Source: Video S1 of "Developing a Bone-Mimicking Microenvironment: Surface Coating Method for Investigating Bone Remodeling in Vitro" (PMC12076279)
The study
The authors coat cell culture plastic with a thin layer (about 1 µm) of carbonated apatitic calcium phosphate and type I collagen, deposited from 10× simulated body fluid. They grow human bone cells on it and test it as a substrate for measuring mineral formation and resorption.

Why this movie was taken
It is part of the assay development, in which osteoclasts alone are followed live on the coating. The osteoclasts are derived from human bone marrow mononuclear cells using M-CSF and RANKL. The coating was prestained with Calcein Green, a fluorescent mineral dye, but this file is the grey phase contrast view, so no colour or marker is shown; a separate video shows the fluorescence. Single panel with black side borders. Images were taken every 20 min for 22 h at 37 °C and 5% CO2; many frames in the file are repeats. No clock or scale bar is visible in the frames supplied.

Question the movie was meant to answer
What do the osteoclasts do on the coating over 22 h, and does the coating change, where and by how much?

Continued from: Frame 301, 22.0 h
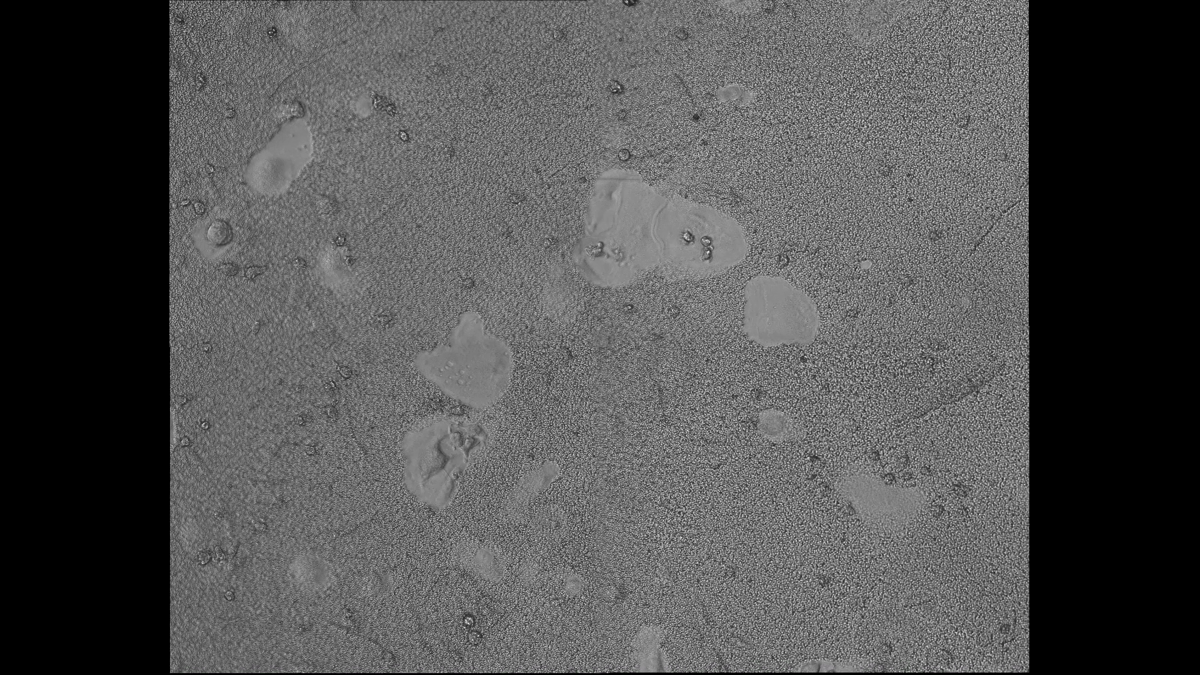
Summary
Osteoclasts dissolve mineral by acidifying the space beneath them and digest collagen with cathepsin K; this is known from other work. Here they resorbed slowly and locally. Half a dozen coating-free patches existed at 0.0 h, so resorption had begun earlier. Resident cells then alternated between raised and flat shapes, often within an hour and out of step with one another, most repeatedly in the broad patch.

Meanwhile the patches grew, mostly on one side. The narrow-necked patch spread to the lower left from about 3 h, then downward and right. The joined pair gained its lower margin early and a lower-left lobe at 12 to 17 h. The isolated oval crept right, the upper-left patch to the lower left, and the broad patch into a lower lobe after 9 h. At lower right, an osteoclast-like cell left a thinned site and cleared adjacent coating from about 7.5 h. A zone at the upper right edge advanced until about 11 h, then turned grainy at 17 to 19 h as its cell probably withdrew. Small round cells wandered widely without evident fusion or visible stripping of coating.

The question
Largely answered with the calcein video of the same field. Dye-poor ground rises from about 9.5% to 14% of the field, while most bare coating keeps its grain and nearly all its dye. From 0.0 to 22.0 h, smooth and dye-poor areas agree on gains of about 40% for the joined pair, 40 to 50% for the upper-left patch, 25 to 40% for the oval and 20 to 30% for the broad patch. Smooth ground in the narrow-necked patch more than doubles but its dye-poor area gains only half, because the cell also spread over coating thinned earlier. The lower-right dye-poor area triples, and that around the small rounded cell below the oval doubles. Local mineral went in roughly 3 to 8 h once a cell spread over it. Dye loss is not depth, and there is no scale bar or cell-free control, so absolute amounts remain open.

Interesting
1. Patches grow on one side. The oval's left border stays fixed as its right advances, and the narrow-necked patch keeps its tip. On bone slices, osteoclasts that have made a pit often continue on one side only, moving while they resorb, with a crescent-shaped sealing zone [PMC5482982]. The same may happen here. I am confident of the asymmetry, less of the mechanism. Live actin with calcein imaging could test whether a sealing zone tracks the advancing edge, and cathepsin K inhibition whether advance needs collagen removal, as trench formation does on bone [PMC7460581].

2. Contraction cycles may mark switching between resorbing and non-resorbing states, or merely tension changes. The cycles are clear, the link is a guess. Imaging actin with an acid-sensitive probe, with and without myosin inhibition, would show whether acidification follows them.

3. Grain does not report intact mineral. The old lower-right site has lost about 70% of its dye yet looks as grainy as untouched coating, and the upper right zone regains grain at constant low dye. Phase contrast therefore shows near-complete removal or a cell cover, and misses thinning. The grain may be residual mineral or undigested collagen; cells in pit mode on bone leave demineralized collagen behind [PMC7460581]. Confidence in the mismatch is high, in its cause low. Collagen staining and topography after cell removal would tell.

